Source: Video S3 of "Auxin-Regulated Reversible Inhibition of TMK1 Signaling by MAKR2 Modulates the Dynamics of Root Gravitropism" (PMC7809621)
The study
The authors examine what MAKR2, a member of a family of unstructured proteins that can bind the plasma membrane, does in root gravitropism, and how it relates to the receptor-like kinase TMK1 and to the plant hormone auxin.

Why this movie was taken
To follow MAKR2 in living roots while the medium is changed in a microfluidic setup. Seedling roots express MAKR2prom::MAKR2-tdYFP (yellow fluorescent tag), shown in pseudocolour (blue to green here). Vertical confocal, 20x objective, 488 nm laser, one image per minute. The first three images are in hormone-free 1/2 MS; then 10 µM NAA (synthetic auxin), IAA (auxin) or benzoic acid (BA, inactive analogue, control) is added. Labels give medium and time; the clock runs from -2 min and reads 4 min in the last frame. The treatments probably play one after another; their order is unsure. High laser power raises background, including in intracellular bodies, and speeds photobleaching; BA controls for bleaching. Scale not stated.

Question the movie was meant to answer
Does the distribution of MAKR2-tdYFP within root cells change after each treatment, and if so, how soon?

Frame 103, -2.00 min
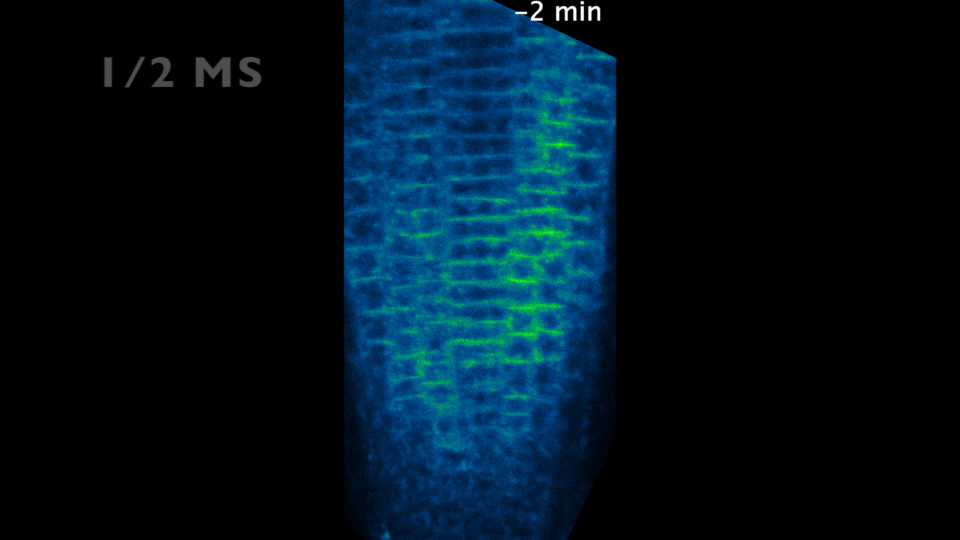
This is the growing tip of an Arabidopsis root, where files of short meristematic cells stack above the root cap. MAKR2 has no stable fold. Proteins of its family are known to hold onto the plasma membrane largely through positively charged stretches that bind anionic lipids on its inner face, an attachment that can be reversed quickly. Auxin distributed unevenly across a root tip drives gravitropic bending, and TMK1, a receptor-like kinase at the plasma membrane, takes part in auxin signalling. The experiment asks whether auxin shifts MAKR2 between membrane and cytosol within minutes, too soon for new gene expression to be the likely cause.

In hormone-free medium, the cells hold much of their MAKR2 at the membrane: MAKR2-tdYFP outlines them, most strongly at the transverse end walls, with weaker sides and dimmer interiors. Two neighbouring membranes meet at each end wall, so the frame cannot tell which cell end carries the protein. MAKR2 is strongest in a few files to one side of the centre and faint in the cap, probably reflecting promoter activity and partly the optical plane. Some interior haze is background from the high laser power, so the membrane-to-interior contrast is the baseline to follow.

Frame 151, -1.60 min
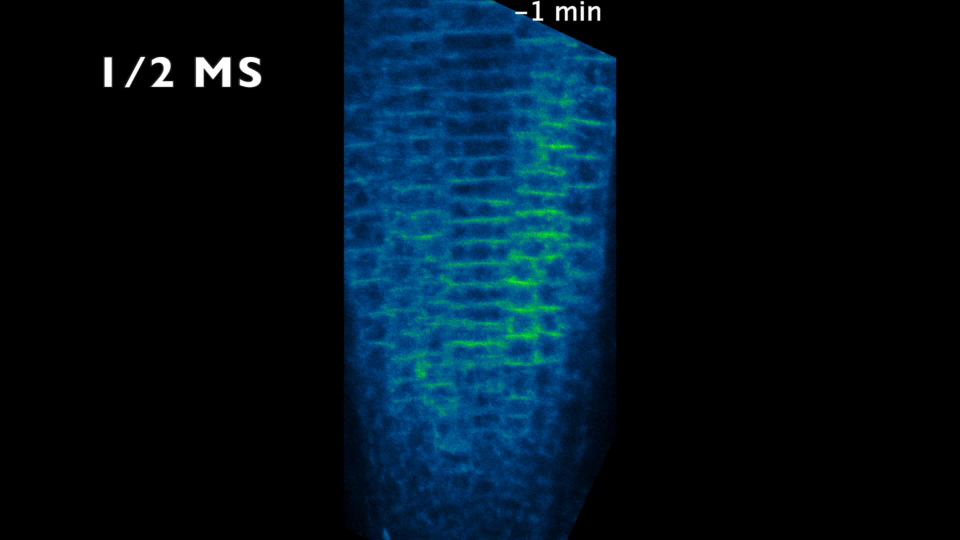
The root cells keep MAKR2 at their membranes through this minute in hormone-free medium (the clock now reads -1 min). The same end walls stand out in the same files, and the interiors remain darker. In other proteins of this type, membrane binding is a balance between attachment and release, so a steady outline need not mean that individual MAKR2 molecules stay put.

MAKR2-tdYFP is slightly fainter along many membranes, especially in the weaker files across from the bright ones, but the interiors show no matching gain. Photobleaching or a slight change of focus therefore explains the loss more simply than release into the cytosol, though a small release could hide in the background haze. Because this dimming comes before any auxin, fading alone will not count as a response later. Evidence for relocation would be membranes losing contrast against interiors that hold or gain signal, beyond what benzoic acid produces.

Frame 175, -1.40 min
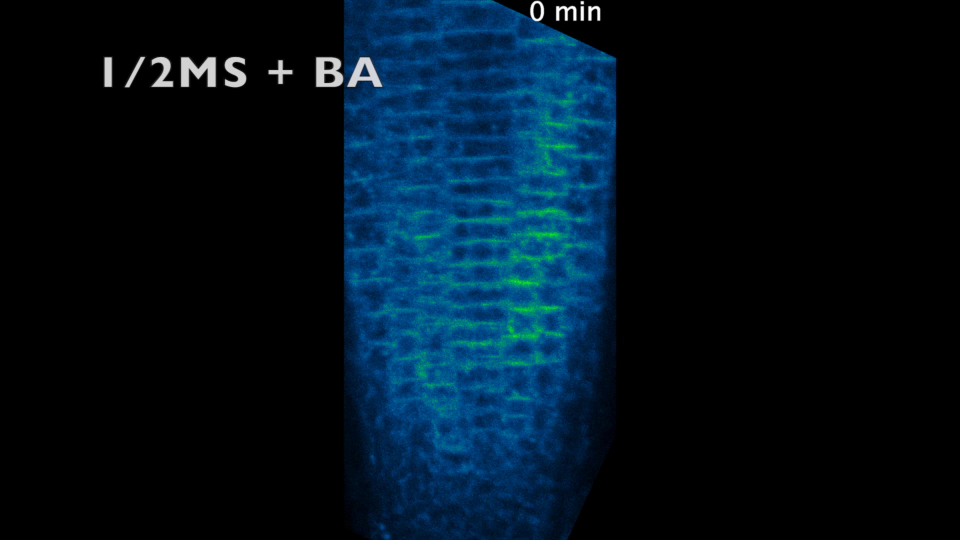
The root cells still hold MAKR2 at the plasma membrane as the medium switches to benzoic acid, so this is the control run. MAKR2-tdYFP marks the same end walls in the same files. It is a little fainter on many of them, including some in the strong files, while the interiors stay dark, which again fits bleaching or slight focus drift better than release into the cytosol.

This 0 min image was already showing before the label changed, and it is probably the third hormone-free image. It therefore completes the baseline and says nothing yet about a response to benzoic acid.

Benzoic acid is a useful comparison because, like auxin, it is a small aromatic weak acid that can enter cells and release protons there, but it has little auxin activity. If MAKR2 stays on the membranes in the coming minutes, then medium exchange, weak-acid loading and laser exposure are not enough to dislodge it.

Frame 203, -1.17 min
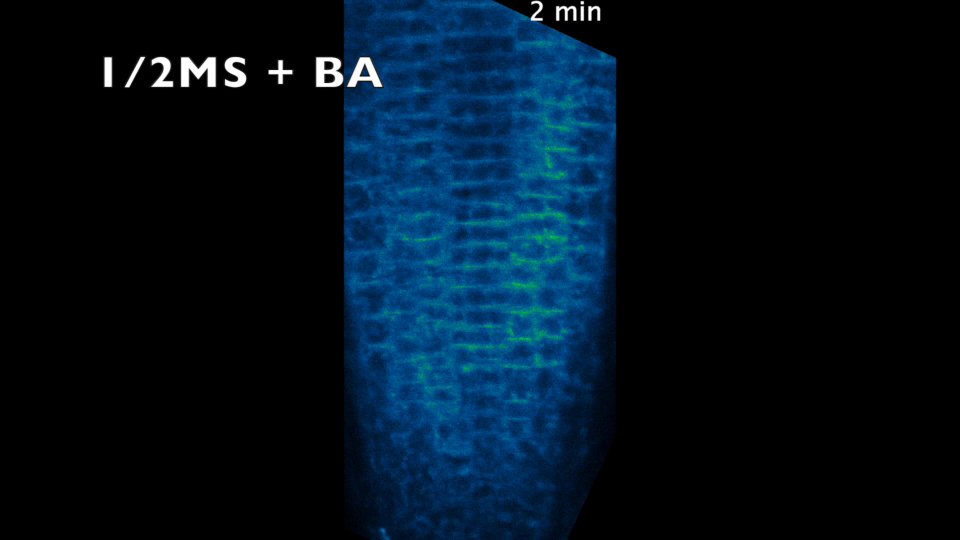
Two minutes into benzoic acid, the root cells still keep MAKR2 at their plasma membranes. The same end walls stand out in the same files, and the interiors remain darker than the membranes around them. MAKR2-tdYFP continues to fade step by step over both minutes, most visibly on the end walls of the strongest files. The interiors of those cells do not brighten in return, so the loss again looks like bleaching, perhaps with a little focus drift, rather than a move into the cytosol.

The weak acid may by now have slightly acidified the cytosol, though nothing here measures pH. If so, that change, together with the medium exchange, is not enough to strip MAKR2 from the membrane. Its electrostatic attachment, presumably to anionic lipids, appears to hold. A small release could still be hidden in the haze, so this fading sets the minimum that an auxin effect must exceed.

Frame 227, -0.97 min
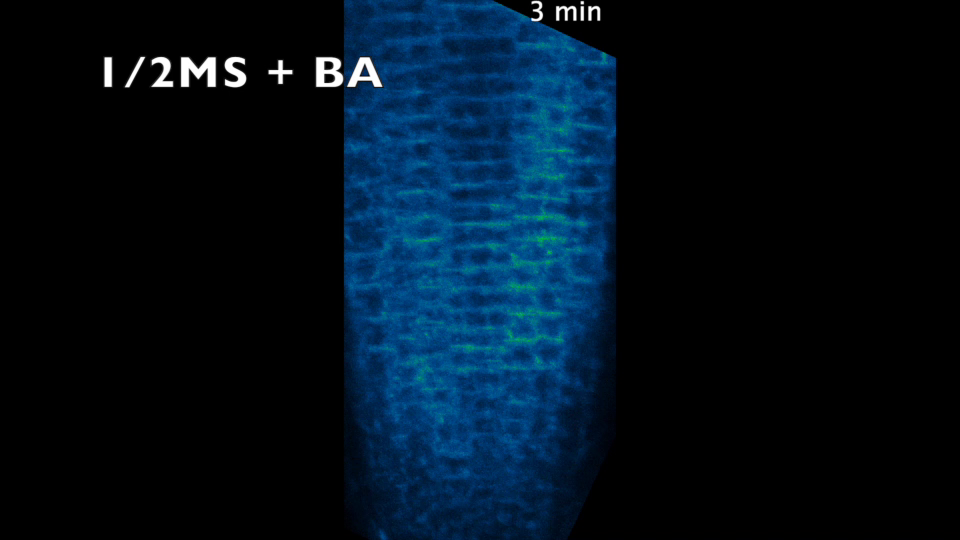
The root cells still hold MAKR2 at their plasma membranes three minutes into benzoic acid. MAKR2-tdYFP marks the same end walls in the same files, including the weaker central files, where dark interiors still separate successive walls. The strongest files fade again, but their interiors gain no clear signal, so there is still no sign of a wholesale move into the cytosol.

The fading is uneven. In the upper part of the strong files, a short bright stretch of side membrane is largely lost and the cell outlines look different, while nearby end walls only dim. Slight focus drift or root movement probably adds to bleaching here, since bleaching alone should dim neighbouring membranes similarly.

This control also tightens the earlier criterion: if the interior haze is partly background that bleaches little, membranes can lose contrast without releasing MAKR2. An interior gain under auxin would therefore be stronger evidence than interiors that merely hold steady.

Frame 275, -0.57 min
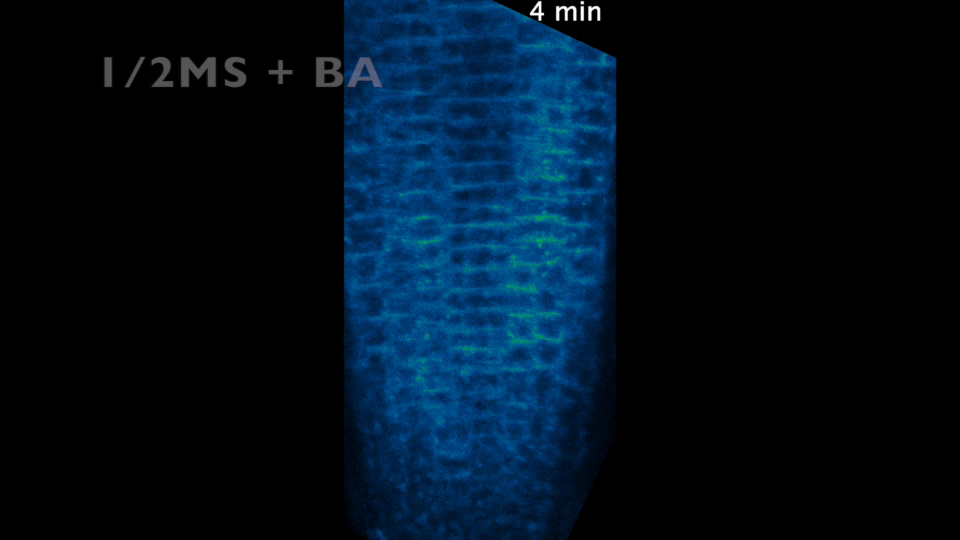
The root cells finish the benzoic acid control, at 4 min, with MAKR2 still at their plasma membranes. MAKR2-tdYFP marks the same end walls in the strong files, and the weaker central files keep a ladder of walls separated by dark interiors. Four minutes of medium exchange, weak acid and laser exposure have therefore not visibly driven MAKR2 into the cytosol.

Over this last minute some end walls dim slightly, while a few in the files across from the strongest ones hold or look a little clearer. Bleaching cannot brighten a membrane, so small focus shifts probably account for the mixed changes. The few dots among the walls of the strong files were there before and may be intracellular bodies showing laser background, so they are not good evidence for MAKR2 uptake into endosomes.

If auxin blurs these outlines within the same four minutes, an auxin-specific cause becomes more likely, although this is a single root.

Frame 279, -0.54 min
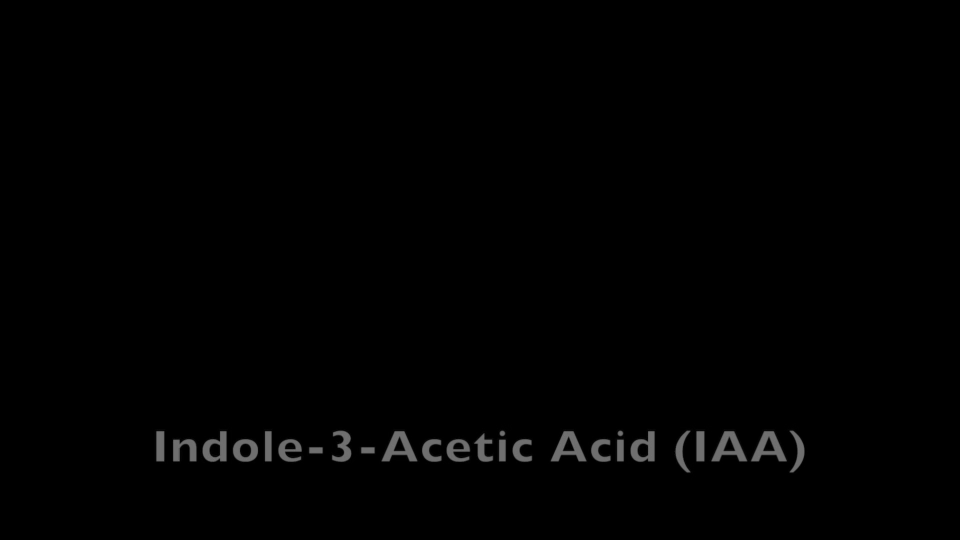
No cells are in view: the benzoic acid run has ended and a title announces indole-3-acetic acid (IAA), so the vanished MAKR2-tdYFP signal says nothing about the protein.

IAA is the main natural auxin. Like benzoic acid it is a weak acid, but root cells also import its anion actively with protons, through AUX1-type carriers known from other work. In other work, nuclear TIR1/AFB receptors handle most of its transcriptional responses, while the cytoplasmic member AFB1 is needed for rapid membrane depolarization and growth inhibition in roots (PMC11427834), and TMK1 at the cell surface takes part in phosphorylation changes within about two minutes (PMC10264606). IAA therefore adds auxin signalling to the chemical load the control tested, although carrier-driven proton entry is a further difference.

The coming root is probably a different seedling, so its membranes and interiors should be judged against its own hormone-free images. A dose of 10 µM bathing the whole tip would also test MAKR2's sensitivity to auxin, without reproducing the uneven auxin of a bending root.

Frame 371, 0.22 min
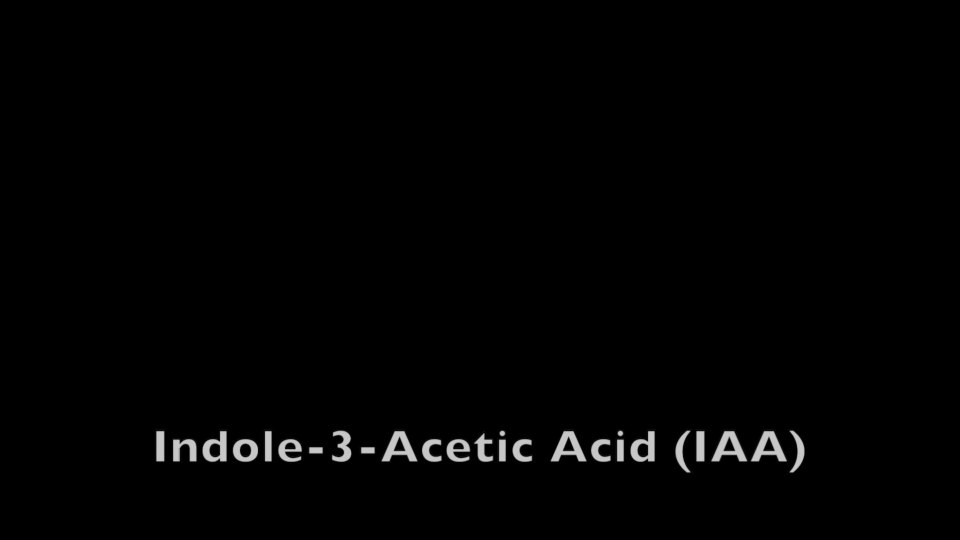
No root is in view yet: only the IAA title is showing, so this interval gives no evidence about MAKR2. The positive time in the label comes from the frame number and does not mean that any cell has met auxin.

When the root appears, the timing of any change could help separate possible causes. In other work on Arabidopsis roots, auxin alters membrane potential, apoplastic pH and growth within about a minute, well before newly transcribed genes could supply much protein. If MAKR2 leaves the membrane in the first one or two images after IAA, a change in its attachment would be the likelier cause, for example phosphorylation near its positively charged stretches or a change in the membrane's negative charge. A slower, progressive loss would be harder to tell from bleaching. With one image per minute, the onset can be placed only to within about a minute.

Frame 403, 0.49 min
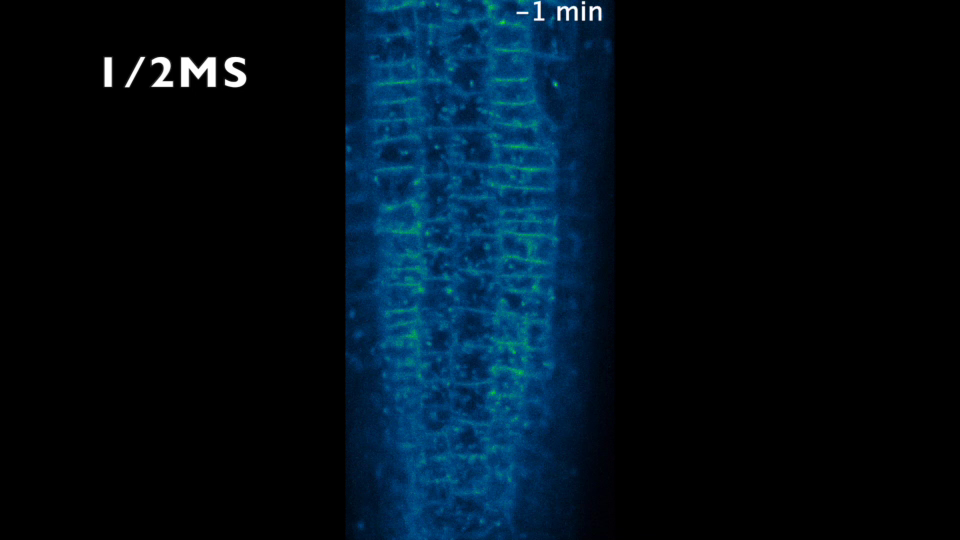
A second root, not yet exposed to IAA, holds MAKR2 mainly at its plasma membranes, as the control root did before treatment. MAKR2-tdYFP is strongest on the transverse end walls of the files flanking the centre, now on both sides, while the central cells have weaker outlines and dark interiors.

Between -2 and -1 min many end walls dim, and the interiors dim with them or hold steady. This again looks like bleaching, perhaps with some focus change, and means fading must be discounted here too.

The cells contain many more dots than the control root's, and several change position or disappear within the minute. They are probably mobile organelles or endosomes, but high laser power makes such bodies glow, so they do not show MAKR2 being taken up. Because they predate auxin, dots alone cannot count as a response.

The files also shift together slightly tipward, which could be growth above pushing the tip forward or simply drift.

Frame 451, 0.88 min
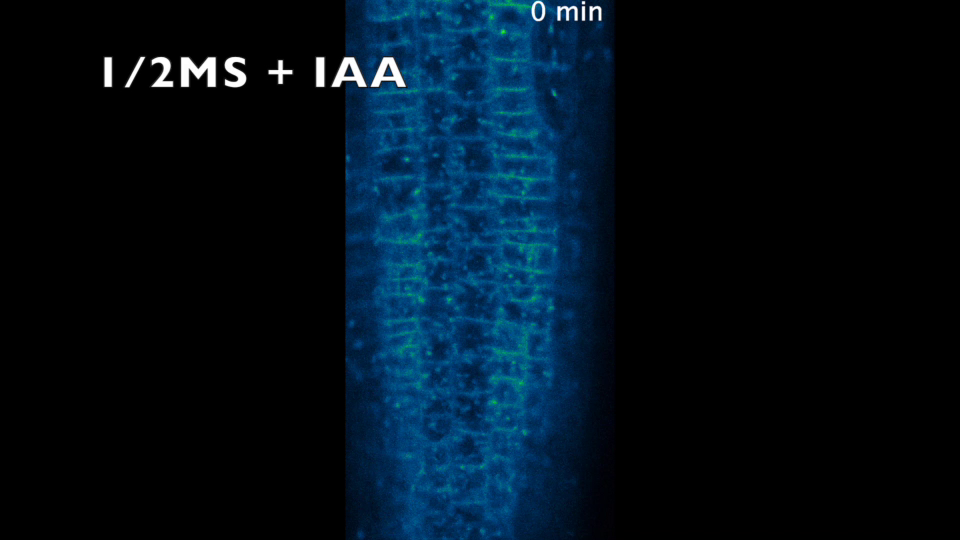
The root cells complete their hormone-free baseline with MAKR2 still mainly at their plasma membranes. The 0 min image appeared before the IAA label and, as in the control, is probably the last image before treatment, so its changes should not be credited to auxin.

Many end walls lose MAKR2-tdYFP again, especially in the upper part of the weaker flanking file, but still stand out, and the interiors gain no clear signal. Bleaching with some focus change remains the simplest explanation. Membrane contrast is therefore already falling, and an IAA effect must exceed this trend.

The tissue moves tipward again, with end walls near the top and bottom shifting by about the same amount. These meristem cells are therefore not visibly lengthening. Elongating cells higher up could be pushing the whole tip forward, although drift would look the same. If it is growth, a slowdown after IAA would independently suggest that auxin had acted, since auxin rapidly inhibits root growth in other work.

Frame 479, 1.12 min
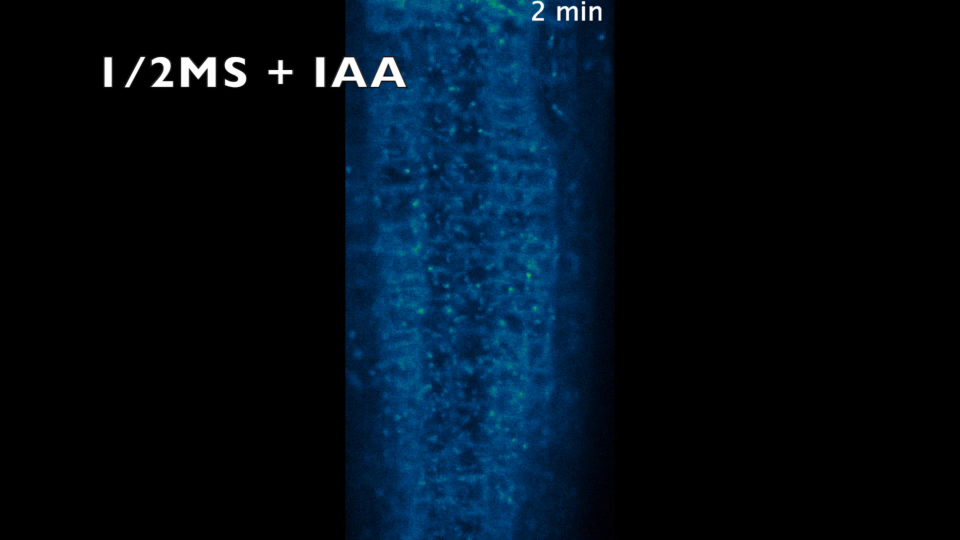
Root cells release much of their MAKR2 from the plasma membrane within the first minute after the IAA switch, the first change to exceed the control's fading. MAKR2-tdYFP abruptly loses its sharp lines at the end walls of both flanking files; the excess of wall over interior falls by about half in the stronger file and a third in the other, while the interiors nearly hold. By 2 min the cells stay in that state, with only faint walls left.

Bleaching should not act this suddenly, and many dots stay crisp, so focus loss alone is unlikely. Acid dimming of YFP should darken the interiors too. Relocation into the cytosol fits best, but the interiors show no clear net gain, so how much of the haze is MAKR2 is unclear.

This speed favours weakened attachment over new gene expression. In other work, the related protein BKI1 leaves the membrane when brassinosteroid signalling phosphorylates it. MAKR2 may be released similarly, perhaps through TMK1, but this movie does not test that.

In the same minute the tissue's tipward advance falls from about half a short cell length per minute to a little over a quarter, and stays there at 2 min. Rapid auxin inhibition of growth would do this, although changing drift could too.

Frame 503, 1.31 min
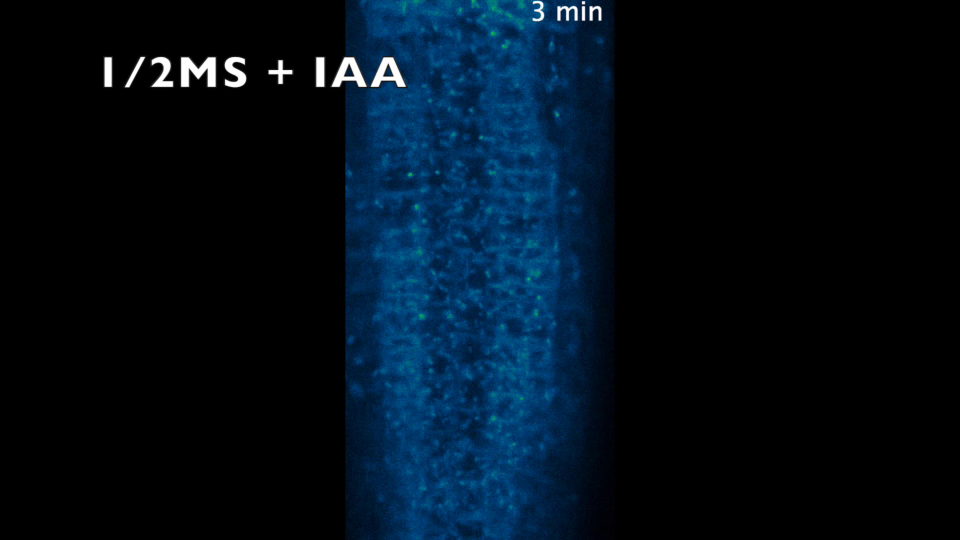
Root cells keep MAKR2 off the membrane through the third minute of IAA, with no sign of recapture. MAKR2-tdYFP still forms a diffuse haze in both flanking files, crossed by faint end walls. A few walls in the upper parts of these files look slightly clearer, but nothing like the baseline outlines, so a small focus change is a likelier reason than reattachment.

The response therefore looks like a fast step followed by a plateau, as if auxin quickly set a new balance between attachment and release. The remaining walls may carry a small bound pool or background. The haze itself now dims a little overall, which bleaching could explain; degradation of released MAKR2 cannot be excluded, but nothing specifically indicates it.

The dots keep rearranging as they did before auxin, without clearly accumulating, so endocytosis gains no support as the release route. The tissue advances tipward by only about a quarter of a short cell length, roughly half its pace in the last minute before IAA. The slowdown thus persists alongside the membrane loss, as sustained growth inhibition would predict, but drift could still contribute.

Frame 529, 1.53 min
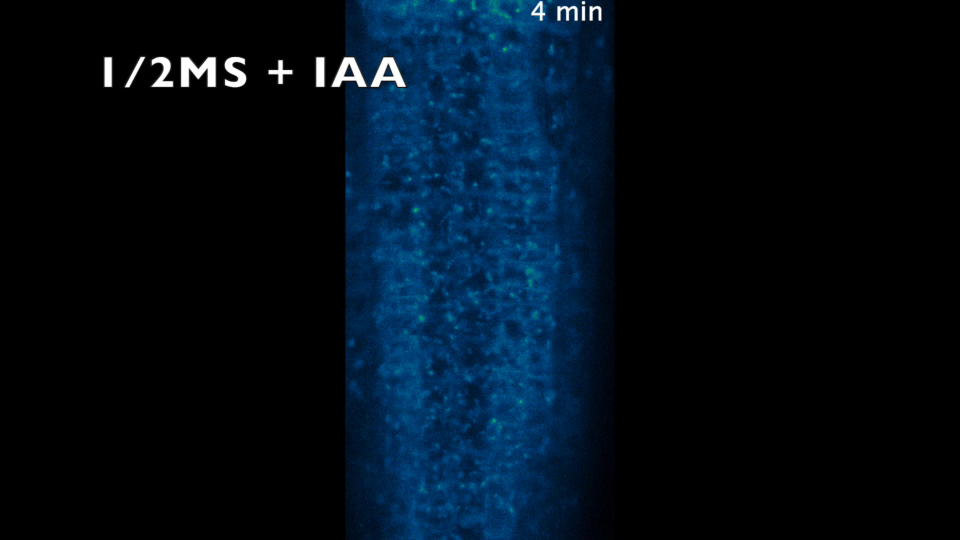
The root cells end the IAA run, at 4 min, with most of their MAKR2 still off the plasma membrane. In both flanking files MAKR2-tdYFP remains a diffuse haze, and several of the faint end walls that looked clearer at 3 min have softened again while a few thin ones show lower down. This mixed change supports small focus shifts rather than recapture. The control root kept a clear ladder of walls over the same four minutes, so medium exchange, weak acid and bleaching do not readily explain the loss, although each treatment is a single root.

Rounded dark gaps within the haze, probably vacuoles or nuclei, would fit a cytosolic pool that these compartments exclude, but background could look similar.

Because IAA is still present, the movie cannot show whether release is reversible. The plateau could mean sustained signalling or slow reattachment. The dots still rearrange without accumulating.

The tipward advance halves again, to about a quarter of its pace just before IAA, while MAKR2 hardly changes. If this is growth, its inhibition deepens after release is already complete. The control root barely moved even before treatment, so it cannot show what medium exchange alone does to this movement.

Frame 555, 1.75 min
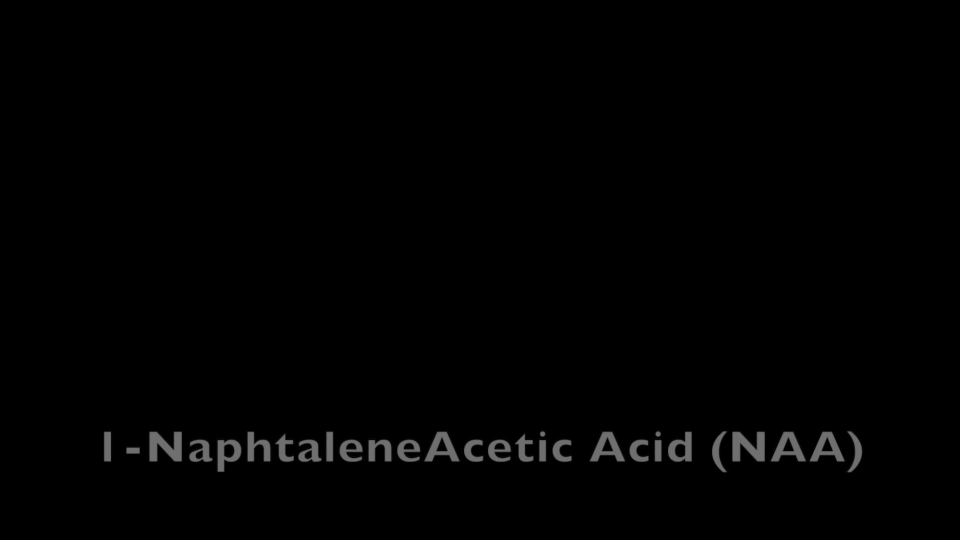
No cells are in view: the IAA run has ended, its 4 min image unchanged until the cut, and a title announces 1-naphthaleneacetic acid (NAA). The lost MAKR2-tdYFP signal therefore says nothing about the protein, and recovery after IAA was not followed.

NAA is a synthetic auxin that in other work enters plant cells largely by diffusion, with much less need for AUX1-type carriers than IAA. It therefore addresses a difference the benzoic acid control left open. If MAKR2 also leaves the membrane under NAA, strong carrier-driven proton entry is probably not required, and auxin perception becomes the likelier trigger. A weaker or later release would be harder to read, because uptake and receptor affinity both differ between the two auxins.

A second auxin would also make a peculiarity of the IAA root less likely. Neither result would show whether TMK1 is involved.

